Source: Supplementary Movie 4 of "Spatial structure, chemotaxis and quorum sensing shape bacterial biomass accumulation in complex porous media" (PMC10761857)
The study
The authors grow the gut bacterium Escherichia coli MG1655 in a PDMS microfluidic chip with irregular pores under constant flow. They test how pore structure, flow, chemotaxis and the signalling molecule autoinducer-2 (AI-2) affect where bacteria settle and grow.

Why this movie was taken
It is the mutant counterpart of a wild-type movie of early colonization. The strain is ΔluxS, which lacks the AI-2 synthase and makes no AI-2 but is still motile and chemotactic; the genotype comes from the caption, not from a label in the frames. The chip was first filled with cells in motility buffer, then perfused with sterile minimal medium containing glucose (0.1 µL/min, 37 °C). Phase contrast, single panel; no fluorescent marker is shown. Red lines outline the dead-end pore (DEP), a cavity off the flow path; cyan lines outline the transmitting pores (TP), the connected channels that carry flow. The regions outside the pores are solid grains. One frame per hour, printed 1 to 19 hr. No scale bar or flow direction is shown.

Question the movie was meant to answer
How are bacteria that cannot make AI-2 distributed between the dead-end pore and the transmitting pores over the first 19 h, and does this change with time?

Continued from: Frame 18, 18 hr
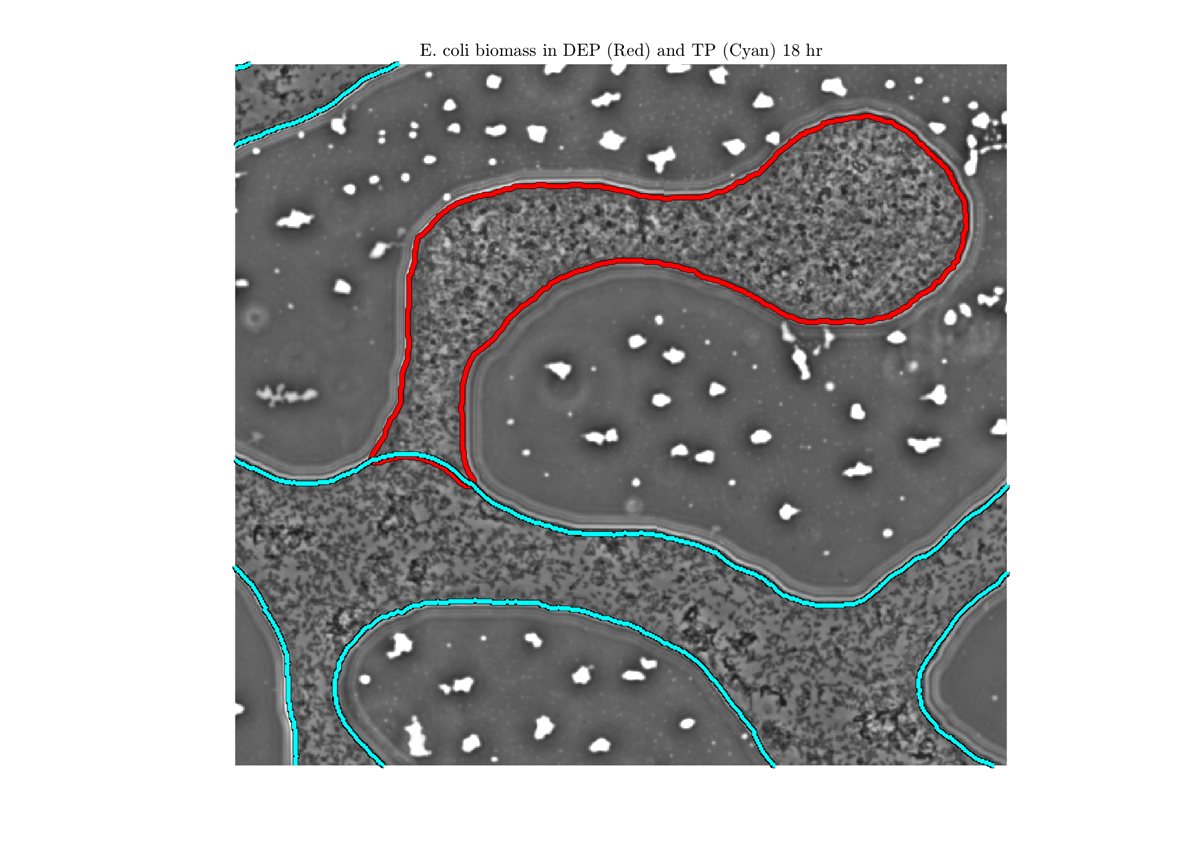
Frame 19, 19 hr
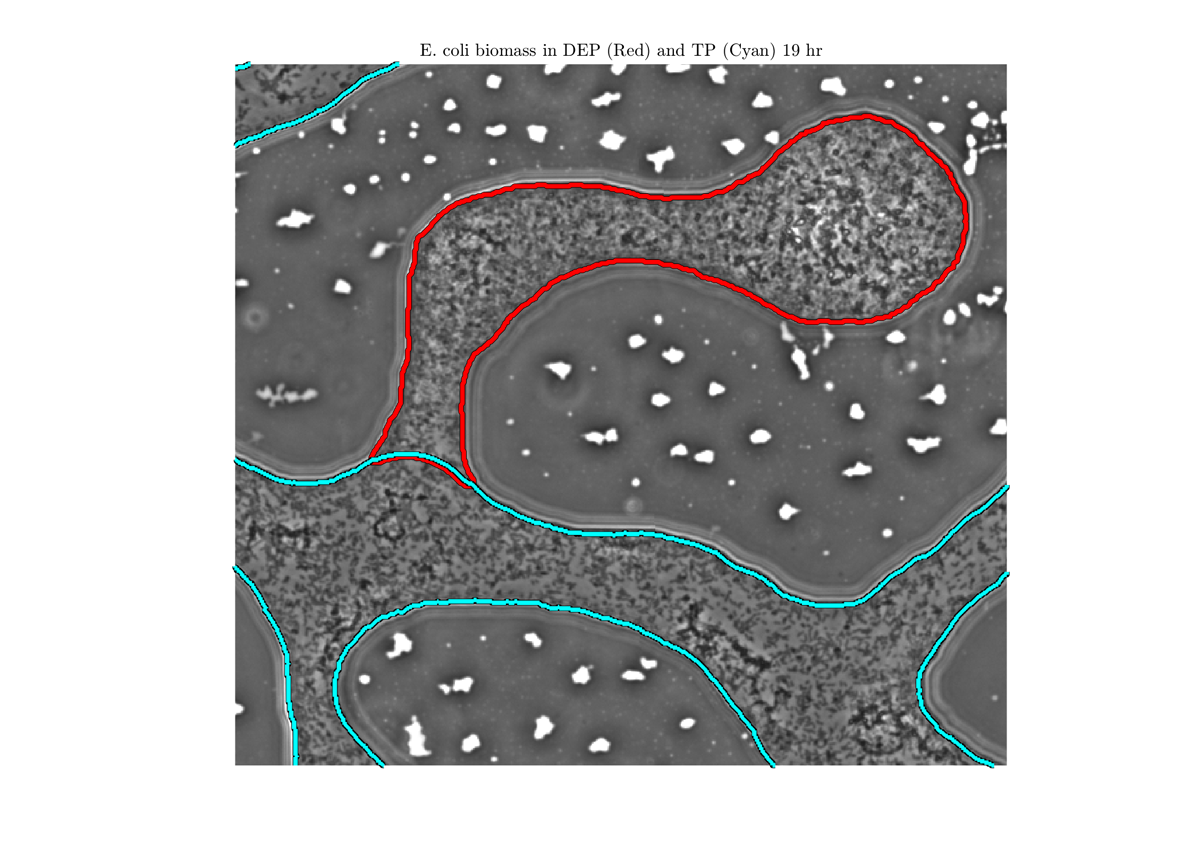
The ΔluxS cells in the bulb now probably pack or clump together, making the deepest, least-flushed end of the dead-end pore the most heavily textured habitat. Within an hour its fairly even mottling becomes coarse dark patches around bright spots, while the bend and neck change little and the mouth stays thinner. Daughters retained there could collide and stick, perhaps through Ag43, or stack through the depth. The neighbouring grain stays sharp, so a general focus shift is unlikely, but contrast is not a cell count and only one frame shows this state.

In the flow channels, the clump beside the central grain extends along the surface again as a thick dark band, and the cluster just outside the dead-end mouth tightens into a ring, supporting continual remodelling under shear.

Over 19 h, the mutant goes from similar occupancy, through an early phase when the channels lead, to a denser dead-end pore. Growth and retention can achieve this without self-made AI-2. In the wild-type counterpart movie the dead-end pore leads from about 3 hr and its channels stay much sparser, so AI-2 may favour early recruitment, though one chip of each strain cannot establish it.

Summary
Flow through the transmitting pores brings glucose and removes loose cells; the dead-end pore exchanges solutes mainly by diffusion and shelters cells from shear. ΔluxS cells begin as sparse single rods in both habitats at 1 hr. Numbers rise sharply to 2 hr and more slowly to 4 hr, probably through settling cells, and the channels pull ahead. They then rise only about a fifth until 8 hr, while nearly all cells keep their positions, suggesting attachment during a growth lag. From 9 hr both habitats fill, probably by division, with net doubling of roughly two to three hours in the dead-end pore and longer in the channels. The dead-end pore overtakes the channels at about 11 to 12 hr, and by 16 hr overlapping, partly blurred cells crowd it from bend to bulb, consistent with swimming daughters being retained. In the channels, rods remain mostly in a surface layer with gaps, while local microcolonies form by 16 hr and remodel through 19 hr, probably through adhesion and shear. By 19 hr the bulb has the coarsest, highest-contrast texture, suggesting dense packing or clumping.

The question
ΔluxS cells occupy both habitats throughout, but their balance changes. At 1 hr density is similar in both; from 4 to 7 hr the channels hold about half as many cells again per area as the dead-end pore, whose bend matches or exceeds them while its bulb is sparsest. The averages cross at about 11 to 12 hr as the bulb catches up, and by 17 and 19 hr the dead-end pore looks denser, except near its mouth. The companion ΔluxS biomass movie agrees: its signal per area is similar in both habitats until about 11 hr and about twice as strong in dead-end pores at 17 to 19 hr. The movie answers the direction of change clearly, but amounts only partly, because overlapping cells cannot be counted late on. In the wild-type counterpart, cells accumulate in the dead-end pore by 3 to 4 hr while the channels stay sparse; at 13 hr cells cover about a third of the dead-end pore in both strains, but about 30% of the channels in the mutant and 9% in the wild type. Early preference for the shelter, rather than the ability to fill it, is therefore what the mutant lacks here. This fits a role for AI-2, but one chip of each strain and luxS effects on metabolism or motility leave the cause open.

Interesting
First, cells barely increase from 4 to 8 hr, then both habitats expand together. This could be a shared lag after motility buffer, or division balanced by departure. I favour lag, with moderate confidence: attached cells stay in place, and wild-type channels also gain slowly then, although the wild-type dead-end pore keeps filling, perhaps by recruitment. Minute-scale lineage tracking and an inoculum pre-adapted to glucose medium would test it.

Second, the bulb becomes crowded despite lying farthest from fresh medium, and its texture coarsens abruptly between 18 and 19 hr. Swimming cells might help mix nutrients inward, and crowding or oxygen decline might trigger clumping. Crowding is likely, but its cause is uncertain. Depth-resolved imaging, oxygen sensors and non-flagellated or Ag43-deficient mutants would help.

Third, channel microcolonies persist at a few sites, notably beside the central grain, yet keep changing shape, from a chain that breaks by 16 hr to a thick band at 19 hr. Local flow or surface defects may favour retention, with adhesion opposing shear. I am fairly confident of the remodelling, less of its cause. Flow mapping, varied flow rates, repeat chips and adhesin mutants would test it.

